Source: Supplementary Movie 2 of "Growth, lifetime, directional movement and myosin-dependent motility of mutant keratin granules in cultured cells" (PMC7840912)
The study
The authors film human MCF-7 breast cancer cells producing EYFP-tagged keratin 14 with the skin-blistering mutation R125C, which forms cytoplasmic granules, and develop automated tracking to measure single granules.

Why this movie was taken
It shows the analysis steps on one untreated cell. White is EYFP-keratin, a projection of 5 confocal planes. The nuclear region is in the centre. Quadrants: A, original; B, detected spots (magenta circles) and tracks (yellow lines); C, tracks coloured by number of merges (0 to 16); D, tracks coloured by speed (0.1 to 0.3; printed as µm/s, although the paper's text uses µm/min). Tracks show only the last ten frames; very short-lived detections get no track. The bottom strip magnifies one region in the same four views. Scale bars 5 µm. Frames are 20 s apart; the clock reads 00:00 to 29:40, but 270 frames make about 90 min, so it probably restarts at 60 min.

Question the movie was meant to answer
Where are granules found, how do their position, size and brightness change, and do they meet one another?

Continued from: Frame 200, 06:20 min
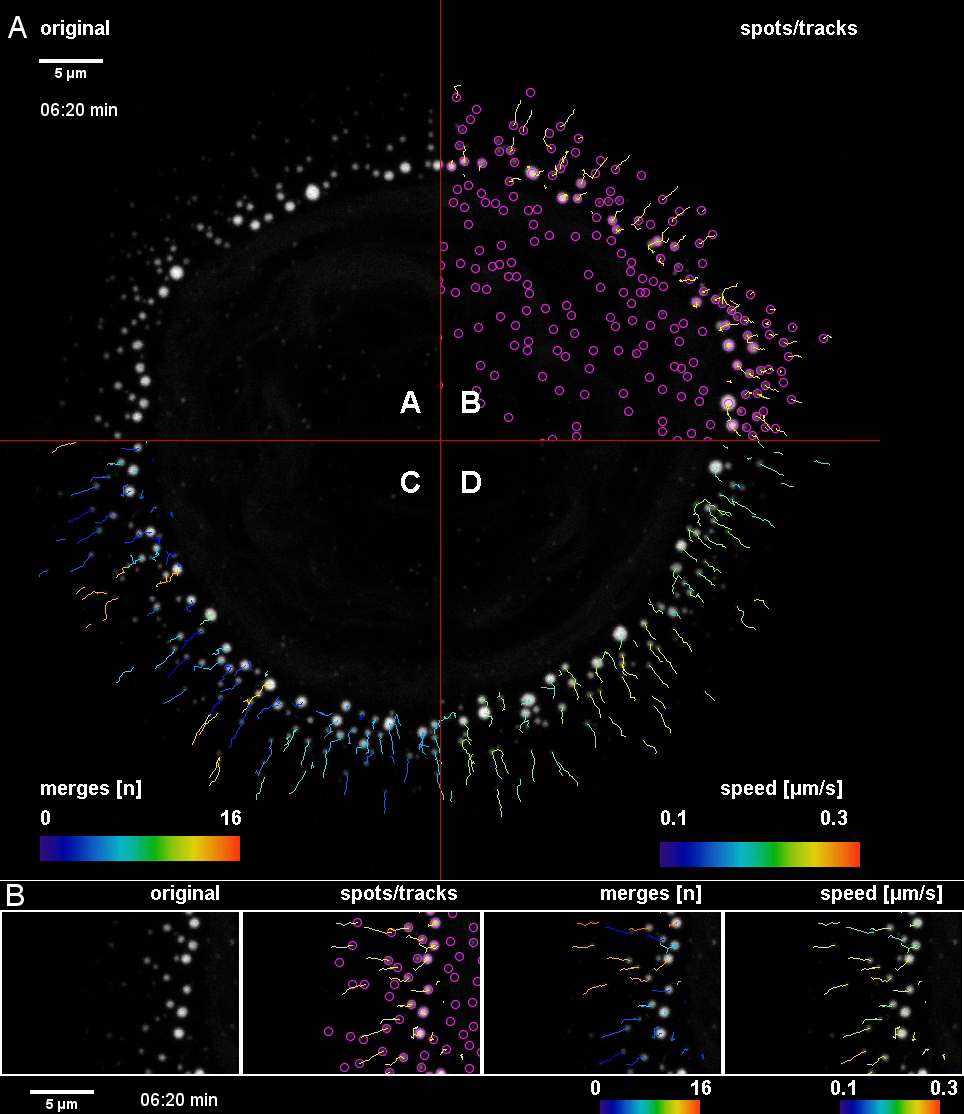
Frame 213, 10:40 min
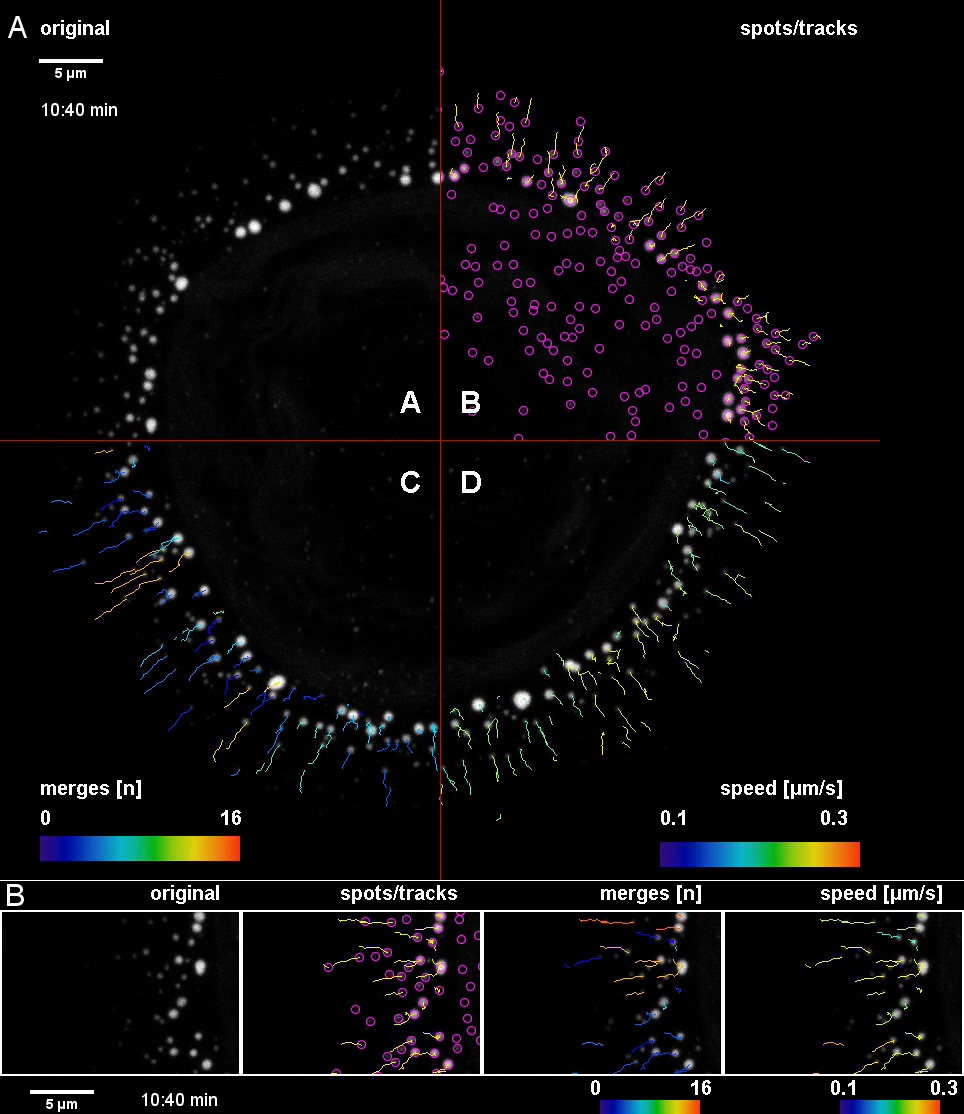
Fusion and disassembly continue on independent schedules at the ring, and the cell now shows both in unusually clear form. In the spots/tracks quadrant, two granules that sat side by side draw into contact at about 09:20 and form one bright body by 10:40. In the speed quadrant, a touching pair becomes a single granule early on and ends as the largest there, whether by further fusion or subunit addition. In the merges quadrant, a granule on a high-merge track becomes larger and elongated by about 10:00, probably absorbing another.

Meanwhile the 05:00 product in the spots/tracks quadrant shrinks to ordinary size by about 09:00 almost where it sat, a bright phase of only about 4 min. The long-lived speed-quadrant granule also finally fades, within 2-3 min and with little movement. Large size thus delays loss unpredictably, and local disassembly remains the best explanation, although exit from the imaged planes is not excluded. Inward supply from the periphery continues.

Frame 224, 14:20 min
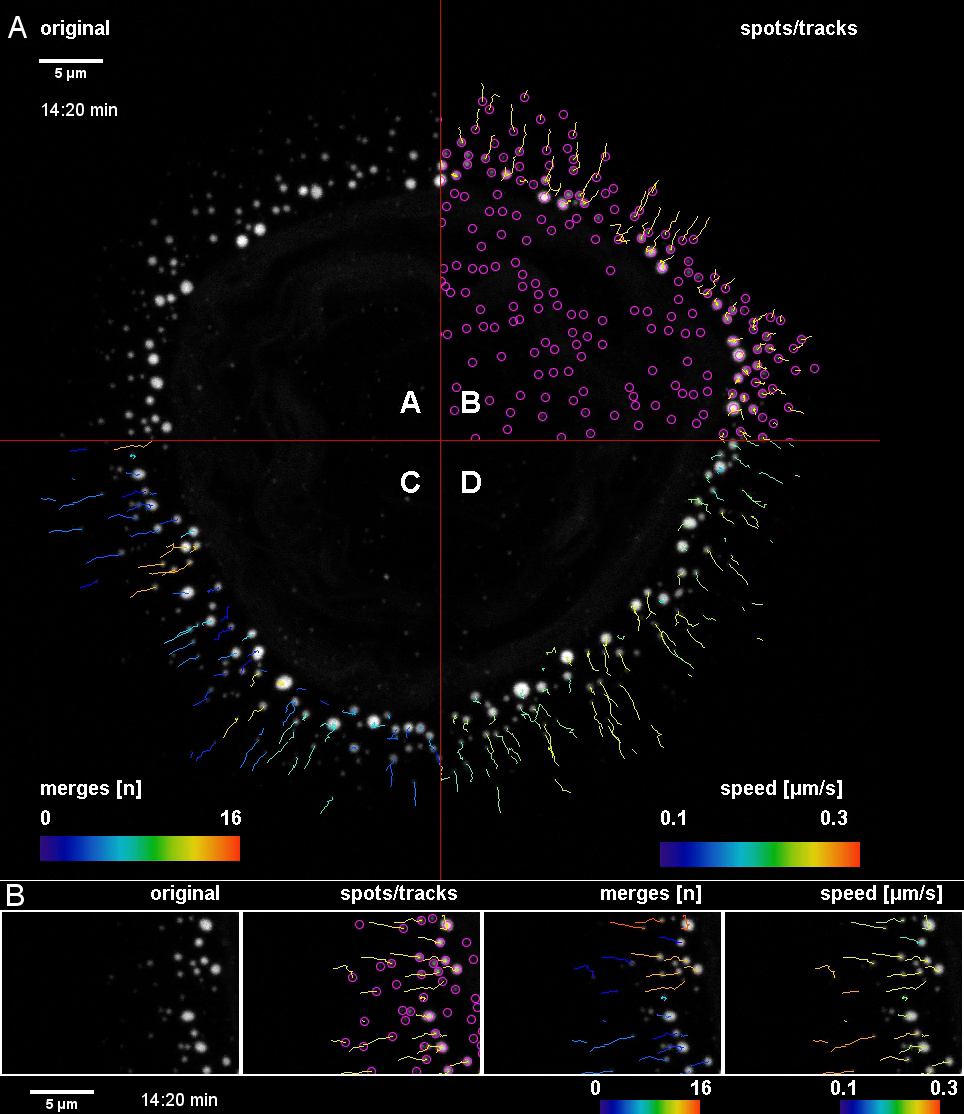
Ring granules keep splitting into two outcomes after contact: some pool their keratin, others stay separate while one is lost. In the spots/tracks quadrant, two granules at the ring's inner edge come together and form one large body by about 12:00, still bright now, and in the magnified region a touching pair likewise becomes one round granule.

The fusion product from 10:40 behaves differently. Another granule comes up beside it by about 12:40, but they do not merge. Instead the product dims almost in place to an ordinary granule by 14:20, after a bright phase of only about 4 min, as the newcomer brightens. The newcomer is itself elongated at 12:20-13:00 as it takes in a second arrival, so fusion with incoming material explains its gain; keratin passing between the two through the soluble pool is not needed, though not excluded.

In the unannotated quadrant, two large neighbours also stay separate while creeping inward by about 0.5 µm, and a third nearby fades. The largest speed-quadrant granule persists, slightly smaller. Inward supply continues unchanged.

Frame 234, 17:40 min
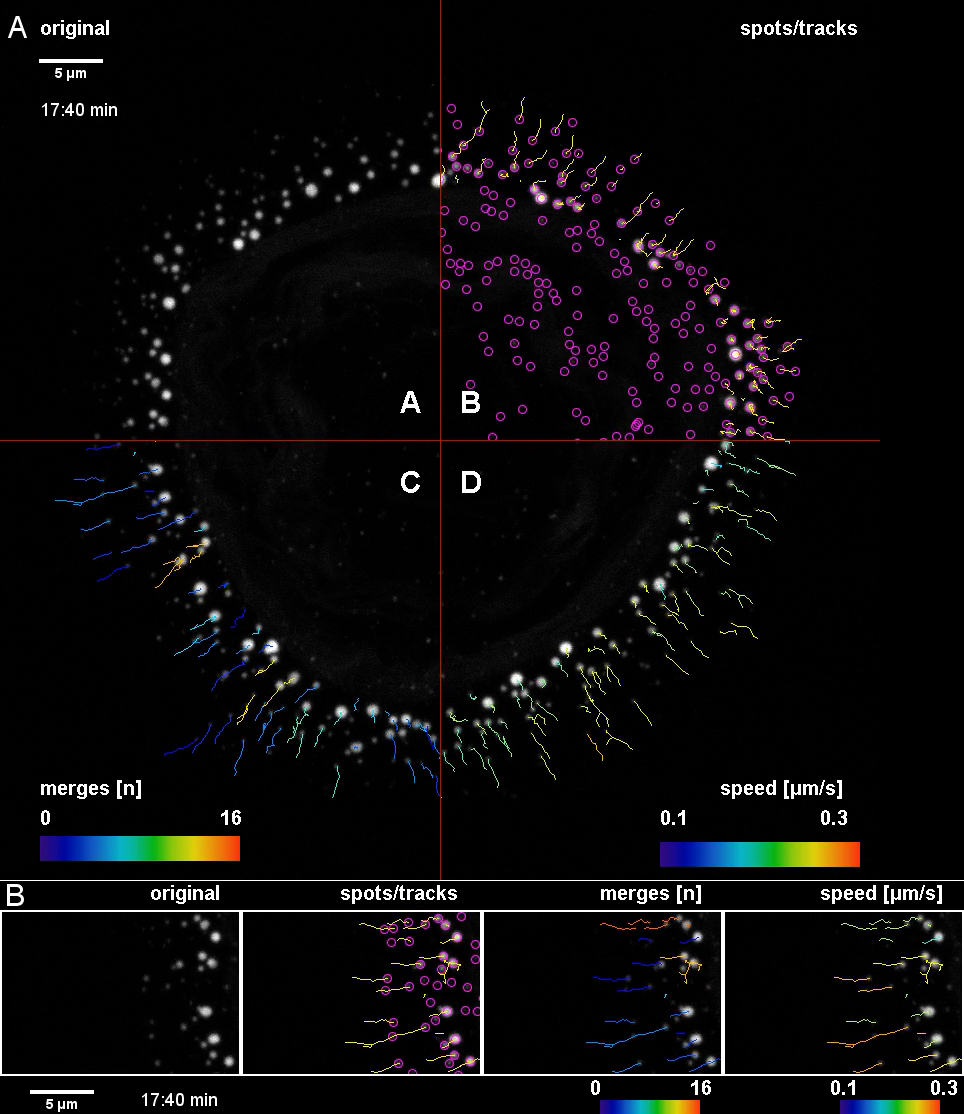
Ring granules keep changing places by growth and loss, but this time many advance farther before fading. On the flank with the magnified region, several bright granules move inward together by about 1-1.5 µm, whereas the largest in the spots/tracks quadrant barely shifts. Slowing at the ring is therefore local and incomplete, probably because the inward flow varies around the cell.

In the unannotated quadrant, an inner-edge granule disappears while two neighbours just outside give way to one bright body, probably by fusion: another upstream replacement. A nearby touching pair also becomes one granule, but the two large neighbours noted earlier stay separate and shrink slightly.

In the spots/tracks quadrant, two bright granules dim after moving about 0.5 µm, while a granule near one of them brightens as arrivals crowd around it. The largest speed-quadrant granule shrinks again while moving about 1 µm. Disassembly thus probably also proceeds during transport, though exit from the imaged planes remains possible. Peripheral supply continues.

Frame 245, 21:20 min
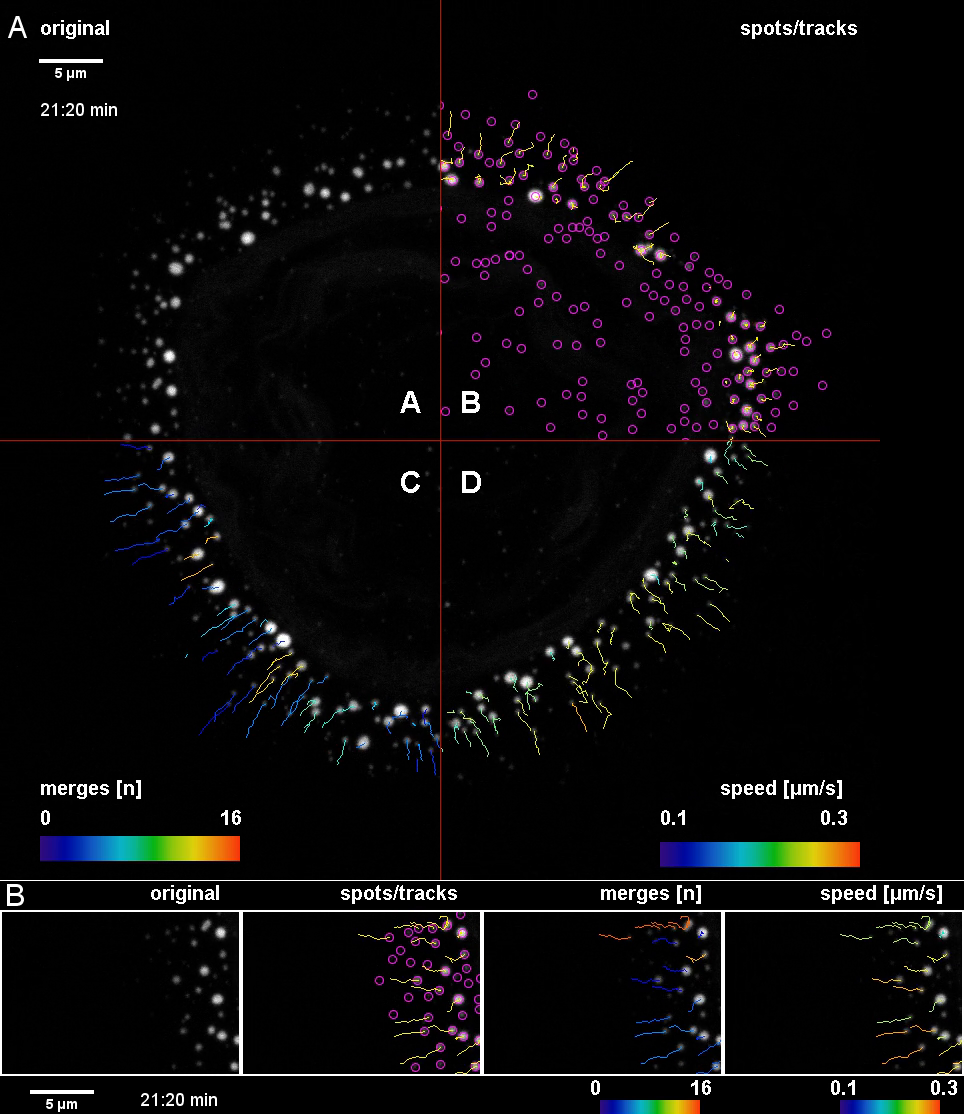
Ring granules are again exchanging members by fusion and local loss, and one flank keeps advancing while others hold still. In the unannotated quadrant, two close bright granules become one body by about 20:00, seemingly midway between their former positions, as expected if both contributed keratin. In the merges quadrant, a tight group at the ring likewise gives way to one large granule. In the spots/tracks quadrant, a bright granule absorbs a small touching neighbour early on and stays large and round, almost stationary.

Contact still does not guarantee fusion: two bright neighbours in the merges quadrant travel inward together by about 1 µm without merging.

Losses continue alongside. In the speed quadrant, two of the brightest granules shrink with little net movement while another nearby brightens. In the magnified region, a bright pair joins at about 18:20 and rounds up within about 20-40 s, but the product then dims steadily and is faint by 21:20, as a granule about 2 µm away grows. Subunits could pass between them through the soluble pool, but newly arriving material explains this equally well. Dim outer granules keep streaming inward.

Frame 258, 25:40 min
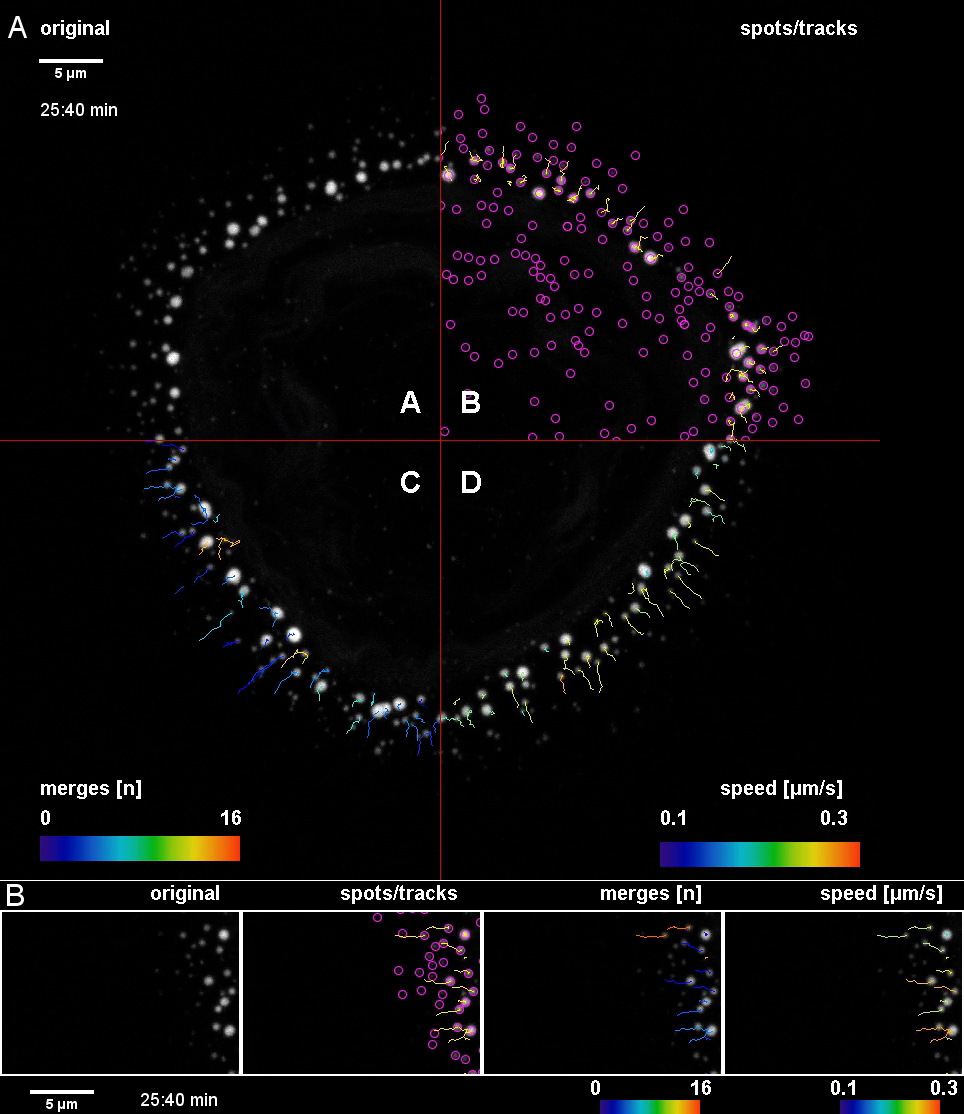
Ring granules keep meeting and losing keratin without every encounter ending in fusion. In the merges quadrant, the two bright neighbours advance roughly 1-2 µm and end up farther apart, so shared transport did not hold them together. At the bottom of that quadrant, several granules converge, and by 25:40 two have formed an elongated body, probably a fusion not yet rounded up. At the top of the spots/tracks quadrant, a close pair is now one bright granule.

Loss stays local. In the speed quadrant, one of two close neighbours dims while the other persists, and the large granule on the flank shrinks after moving about 0.5 µm. In the unannotated quadrant, a bright granule fades while another brightens about 1 µm upstream.

Fewer outer granules now carry tracks, yet dim granules still populate the periphery. This probably reflects the approaching end of the recording, which leaves newcomers too few frames to be tracked, rather than failing supply.

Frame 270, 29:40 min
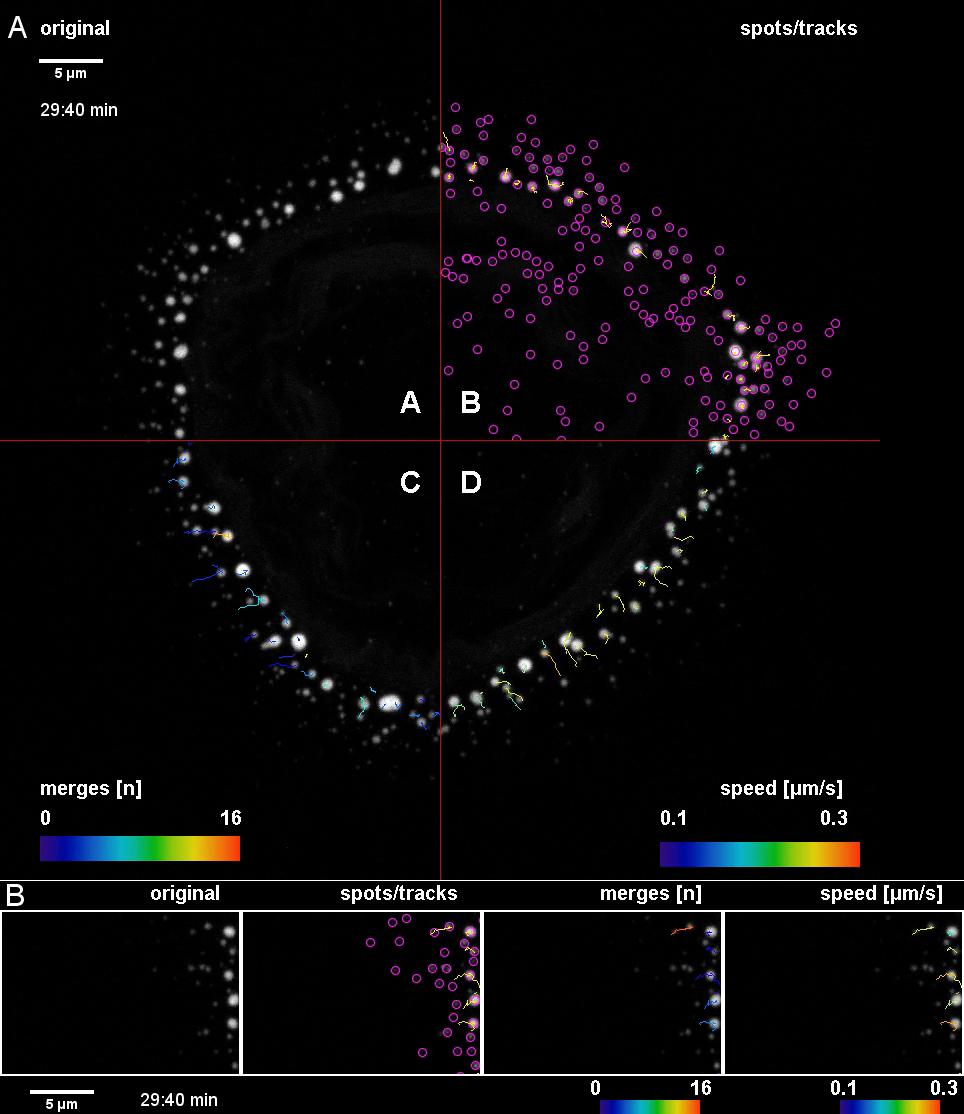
The ring ends the recording as it began, with granules pooling keratin by contact and losing it one by one. In the spots/tracks quadrant, a bright granule takes in its touching neighbour and is one large body by about 27:40, displaced roughly 1 µm along the ring. A bright granule nearer the top fades within 1-2 min. Two others on the right flank stay large and nearly stationary. In the unannotated quadrant, two neighbours join at about 29:00 and are still elongated.

The body at the bottom of the ring grows by two successive fusions. The pair that joined by 25:40 becomes more compact over the next minute or so. At about 27:20-27:40 a third bright granule, which had just absorbed a small one itself, touches and joins it. The new body starts about twice as long as wide and shortens steadily to about 1.4 times by 29:40, so it is still rounding up only two minutes after contact. Large bodies therefore appear to relax as smaller ones do, somewhat more slowly.

Outer tracks have thinned further while dim granules persist, consistent with tracking cut off by the movie's end. After 90 min the zones remain despite turnover: probable nucleation outside, then inward transport and fusion, with loss at the ring. Disassembly and subunit recycling remain inferred, since escape from the imaged planes is not excluded.

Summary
The MCF-7 cell continually supplies and removes mutant keratin granules. Small, dim granules first become trackable mostly 2.5-9 µm outside the ring, probably nucleating there. They move inward at about 0.4-0.5 µm/min, probably with actin flow, which is unlabelled here, and start fusing on the way. At the ring they slow to about 0.25-0.35 µm/min and crowd, and contact often leads to fusion, for example at about 16, 22, 34 and 52 min and restarted-clock 05:00. At 15-17 min in the magnified region the joining granules' summed fluorescence stays almost constant, as true pooling requires. Large granules usually stay bright for about 5-8 min, then lose half their signal in about 3 min while moving only some 0.6 µm. A few last longer, one about 13 min with a fusion midway, and some touching pairs never fuse. Local disassembly with subunit recycling is the likely explanation for fading, though departure from the imaged planes remains possible.

The zoned pattern outlasts its members, but the ring itself slowly contracts. Over 90 min it moved inward by about 5-7.5 µm on the flank with the magnified region and along the bottom, fastest in the last 20 min between the two, but only about 2-3 µm on the opposite flank and the top. The perinuclear bands never visibly gained granule keratin, and on the lower side they grew fainter.

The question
The movie answers it largely. Position is clear: dim, small granules lie outside, and the largest lie in a ring well away from the nucleus (00:00, 29:20, 50:00). Inward movement is clear from the radial tracks at 29:20, 50:00 and restarted-clock 10:40. Granules do meet, and many fuse; 15-17 min in the magnified region and restarted-clock 04:00-05:00 are the best examples. Granule signal rises more than tenfold from the periphery to the ring and falls again within 1-3 µm inside it. The earliest nucleation step and the route of loss are not resolved. Merge colours may include tracking errors, the printed speed unit cannot be right (µm per 20 s frame would fit), and this is one cell.

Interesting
1. Pairs usually pass through an elongated stage and round up within a minute or two. Even the large body at the bottom of the ring, which gained a third granule at about 27:30, was shortening steadily at 29:40. Granules may be partly liquid-like or soft. Confidence is moderate, because rounding below about 1 µm is blurred by the optics. Faster, higher-resolution imaging and half-granule photobleaching would test this.

2. The bright granules stop just outside a faint inner band, and ring and band shift inward together, unevenly (00:00 versus final 29:40). In a companion recording of other cells with labelled actin, small granules lie within the actin-rich rim and the largest at its inner side, so a boundary in actin flow or cell thickness may set where granules are lost. The shift is clear, the cause speculative. Co-imaging actin, membrane and full-depth stacks, then blocking actin flow, would test it.

3. Transport quickens by roughly 20-25%, from about 0.4 to 0.5 µm/min outside the ring, and the speed colours shift the same way. The typical largest granule changes little (about 1 µm throughout), but a few fused bodies reach 1.3-1.5 µm after restarted-clock 10:00. Contraction of the cell's granule ring may accompany faster flow, or illumination may stress the cell. Confidence is moderate for the speed, low for the cause. Several cells under different light doses would distinguish these.

